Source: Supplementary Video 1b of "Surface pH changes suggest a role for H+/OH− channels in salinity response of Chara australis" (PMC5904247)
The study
The authors place giant internodal cells from Chara branchlets in artificial fresh water, then exchange it for saline medium, and use confocal microscopy to image pH in the medium just outside the cell wall.

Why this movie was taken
It follows one living cell in artificial fresh water with 50 mM NaCl. The bath contains 10 µM FITC-dextran 70 kDa (green), a dye too large to enter the cell wall; it reports pH outside the cell and is brighter where pH is higher (relative, not calibrated; the response flattens above about pH 7.5). Green fluorescence is merged with the bright-field image (grey). In other bright-field images of the paper, a white stripe is the chloroplast-free neutral line between opposing cytoplasmic streams. Single panel, ×10 objective. Filming starts after 31 min of salt; the printed clock runs from 0 to about 10 min 19 s over 13 frames, on average about 52 s apart. Scale bar 200 µm.

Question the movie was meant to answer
During salt treatment, how is pH distributed along the cell surface, and does it change with time?

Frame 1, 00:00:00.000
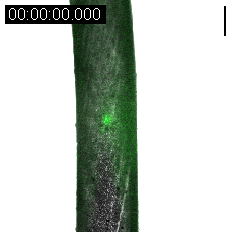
This is one giant Chara internodal cell, about 400 µm wide: a wall, a plasma membrane, a thin layer of cytoplasm with fixed chloroplasts, and a large central vacuole. A neutral line, the chloroplast-free seam between opposing cytoplasmic streams, probably accounts for the pale oblique stripe along one flank.

In fresh water, illuminated characean cells are known to divide their surface into broad acid and alkaline bands. Proton pumps (H⁺-ATPases) acidify some zones, which helps turn bicarbonate into CO₂ for photosynthesis, while passive H⁺ influx or OH⁻ efflux makes others alkaline. Salt threatens this arrangement: Na⁺ entry depolarises the membrane, and electrical work on salt-sensitive Chara suggests that H⁺/OH⁻ channels open (PMC4412000), which would short-circuit the pump. The movie asks where along the surface that happens, and whether the sites stay put.

After 31 min in 50 mM NaCl, the cell surface is already uneven. FITC-dextran is brightest over a compact patch about 50 µm wide at half its height, with a much smaller spot about 80 µm away, so the medium there is probably more alkaline, consistent with local H⁺ uptake or OH⁻ release. Both are far smaller than a classical band. The weaker signal along one flank is harder to read, because cell curvature and dye depth also affect brightness. A tapering strip of the midline carries no dye signal, probably because the optical section lies inside the cell there, so it says nothing about pH. One frame cannot show whether the sites are stable.

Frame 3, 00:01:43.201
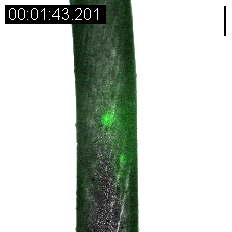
The cell keeps alkalinising the medium at its first site and opens new, smaller sites elsewhere. The original patch stays in place and widens from about 50 to 70 µm at half height; its core is close to the display limit, so growth of the peak itself is hard to judge. The tiny spot beside it at the start is gone by 52 s. A pH difference this small should spread away by diffusion within seconds in open medium, so the patch's persistence suggests that the membrane there keeps taking up H⁺ or releasing OH⁻.

By 52 s, two small alkaline spots have appeared some 340 and 390 µm from the first patch, near pale lines on the flank. By 1 min 43 s, the farther one remains weakly, the nearer one has faded, and the strongest signal lies about 60 µm nearer the first patch. Because the dye is outside the cell, cytoplasmic streaming cannot carry it there directly; probably neighbouring membrane areas switch on and off, though the frames are too far apart to exclude a moving site. Clustered H⁺/OH⁻ channels opening under salt would fit, but reduced local proton pumping could contribute, and this dye cannot separate the two.

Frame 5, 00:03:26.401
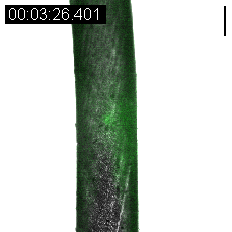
The cell is winding down H⁺ uptake or OH⁻ release at both of its strongest alkaline sites. At 2 min 35 s the first patch has dimmed only slightly and the smaller site about 280 µm away is unchanged; by 3 min 26 s the patch has fallen to roughly half its excess signal, still about 60 µm wide, and the smaller site has nearly merged with its surroundings. FITC-dextran flattens above about pH 7.5, so an earlier pH fall could have been partly hidden.

Diffusion should clear such small patches in seconds in open medium, so this slower fade probably tracks a falling membrane flux: H⁺/OH⁻ channels closing, or local proton pumping recovering. Diffusion may still set part of the pace, as inferred for patches decaying in the dark in salt-free Chara (PMC6820879). Near-simultaneous decline could mean a shared influence, such as membrane voltage, but two sites could also coincide by chance.

The flank signal stays about as bright, which argues against general dye loss or bleaching. The weakened patch keeps its position, so the first site is fixed in place but variable in strength.

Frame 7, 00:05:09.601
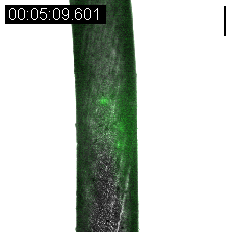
The cell is shifting its alkaline sites rather than shutting them down. By 4 min 18 s the first patch has faded to a haze, while two small FITC-dextran spots have appeared roughly 120 and 190 µm away, on opposite sides of the midline. By 5 min 9 s the one on the far side from the bright flank is gone and the one near that flank remains in place. Two more sites have opened: a stronger patch about 50 µm across, some 120 µm from the original on the side away from the other spots, and a weaker one on the flank, about 110 µm from the persistent spot.

Sites that start and stop independently weaken my earlier idea of a shared cause such as membrane voltage: in so large a cell, voltage should be nearly uniform over these distances. Local control of H⁺/OH⁻ channels, or of proton pumps, fits better. Salt-treated Chara is known to show random small depolarisations, attributed to H⁺/OH⁻ channels (PMC4412000); such short-lived sites could be their local counterpart, but no voltage is recorded here. At 52 s per frame, drifting dye aggregates cannot be fully excluded, although the persistent spot argues against them.

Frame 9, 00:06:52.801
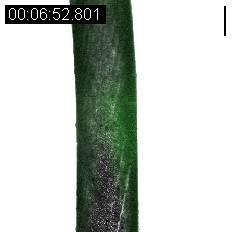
The cell closes down its compact alkaline sites, leaving for the first time only a broad, weaker FITC-dextran signal along one flank. By 6 min 1 s, the strong patch near the midline and the small spot beside the flank have both dimmed roughly in place, and the third site on the flank has sunk almost to the level around it. By 6 min 52 s none stands out clearly, with at most a faint haze at the patch and the small spot. That patch therefore lasted between about 1 and 2.5 min, less than the first one, so local H⁺ uptake or OH⁻ release seems to run in bouts of minutes.

This joint decline of three sites partly reopens the shared influence I had played down: membrane voltage or cytosolic pH might set overall activity while local factors choose the sites, though three sites are few.

The flank signal loses only about a tenth, so dye loss cannot explain the vanished sites. It is stronger over about 500 µm in the middle of the cell's visible length, and the opposite flank shows no such rise, so it may be a real, broader alkaline zone; curvature alone would not explain this, but a tilted cell could.

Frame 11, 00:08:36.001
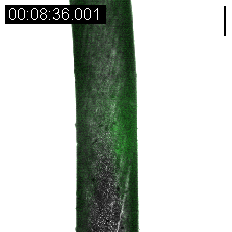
The cell resumes local alkalinisation, this time along the inner edge of the flank zone. At 7 min 44 s FITC-dextran shows at most a weak, diffuse strengthening there, while the last haze near the midline fades. By 8 min 36 s two compact spots, each roughly 40 µm across, stand about 150 µm apart along the cell, with weaker signal between them. Each lies some 40–50 µm from a site seen at 5 min 9 s, so these are probably neighbouring membrane areas rather than the same ones. Local H⁺ uptake or OH⁻ release has therefore probably risen within a minute or so, through channels opening or proton pumps slackening.

The return of activity shows that the previous decline was a pause, not exhaustion of the cell's capacity for these fluxes. Discrete spots cannot come from cell tilt, so at least part of the flank signal is likely to be real alkalinity; the broad background remains uncertain. The spots border the dye-free midline strip, where the optical section probably grazes the cell surface. Sites may simply be seen best there, so their lying near the pale seams is weak evidence that the neutral line favours them.

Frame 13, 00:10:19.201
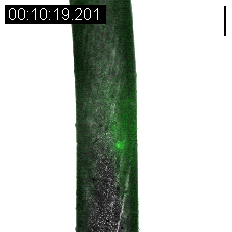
The cell concentrates its alkaline flux into one small site at the inner edge of the flank zone. By 9 min 27 s one of the two earlier sites has gone and the other has weakened to a haze, while a compact FITC-dextran spot stands about 50 µm from the vanished site, on the side toward the other. By 10 min 19 s it has brightened in place to a core roughly 35–45 µm across at half height, with a softer halo; the weak site persists about 120 µm away.

Such a steep peak needs a strong, local and continuing source, probably clustered H⁺/OH⁻ channels. The spot lies within about 10 µm of the one that stood beside the flank from 4 min 18 s to 6 min 1 s, so the same membrane area may have become active again. A stuck dye aggregate could mimic the core, but it would not readily fade and return, and the halo fits alkali diffusing from a point source better. One site vanishing as its neighbour strengthens again favours local control over membrane voltage alone.

After about 41 min in salt, surface pH is still patchy and changing within a minute or two, against a steadier flank signal. Whether salt causes this pattern cannot be judged without a fresh-water comparison.

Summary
A *Chara* internodal cell exports H⁺ through plasma-membrane pumps, while H⁺ uptake or OH⁻ release alkalinises its surface elsewhere. In fresh water, these opposing fluxes are known to form broad bands. After 31 min in 50 mM NaCl, this cell instead shows small alkaline sites, about 25–70 µm across at half height, beside a broader and weaker FITC-dextran signal along one flank.

The first site widens by 1 min 43 s, falls to about half its excess signal by 3 min 26 s and is only a haze by 4 min 18 s. New sites open elsewhere; at 5 min 9 s three are active, the strongest about 120 µm from the first. By 6 min 52 s no compact site clearly stands out. Activity returns as two spots by 8 min 36 s, and ends in one sharp spot, with a weak neighbour, at 10 min 19 s.

Because diffusion should erase such small patches within seconds, each probably needs a continuing membrane flux. H⁺/OH⁻ channels opening under salt would explain this, but locally weakened pumping could contribute.

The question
Partly answered. Along the readable surface, relative pH is patchy: small alkaline sites sit within or near a broader flank signal, and only one brief spot, at 4 min 18 s, appears well to the other side of the midline. The pattern changes within about a minute. The frames at 0 s, 3 min 26 s and 5 min 9 s show the first site fading and others replacing it; 6 min 52 s shows a pause; 8 min 36 s and 10 min 19 s show renewed activity.

The movie gives no calibrated pH, and the dye could hide changes above about pH 7.5. Part of the midline carries no dye signal and cannot be read, and part of the flank signal may reflect cell geometry. A second salt-treated cell, filmed from 77 min, also shows small changing spots, so this cell is not unique, but neither movie has a fresh-water comparison. A later paper, citing the same research, reports that saline turns the bands into transient alkaline spots that last longer after hours (PMC8738779).

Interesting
1. The cell may reuse sites. The spot beside the flank from 4 min 18 s to 6 min 1 s and the final spot lie within roughly 10 µm, although none clearly stood out there at 6 min 52 s. In the second cell some spots also return to nearly the same place, and one stays for about 25 min. This could mean a fixed channel cluster or wall feature; moderately sure of the overlap, less of the cause. Longer, faster imaging with a ratiometric pH dye could test recurrence and exclude a stuck dye aggregate.

2. Several sites lie near the pale seams, probably the neutral line, where the proton-pumping membrane folds called charasomes are known to be absent (PMC4493373). However, many sites also border the dye-free strip, in both movies, so the optical section may simply catch them there; and experimental chloroplast-free windows did not alter pH banding in that study. Low confidence. Mapping sites against the seam through full focal stacks of many cells would test this.

3. Sites sometimes fade together but also replace one another. A shared signal may set overall activity while local control chooses sites; a guess. Salt-treated *Chara* shows random small depolarisations, lessened by zinc, an H⁺/OH⁻ channel blocker (PMC4412000). Simultaneous voltage recording and pH imaging, with and without zinc or pump inhibitors, could separate these influences.

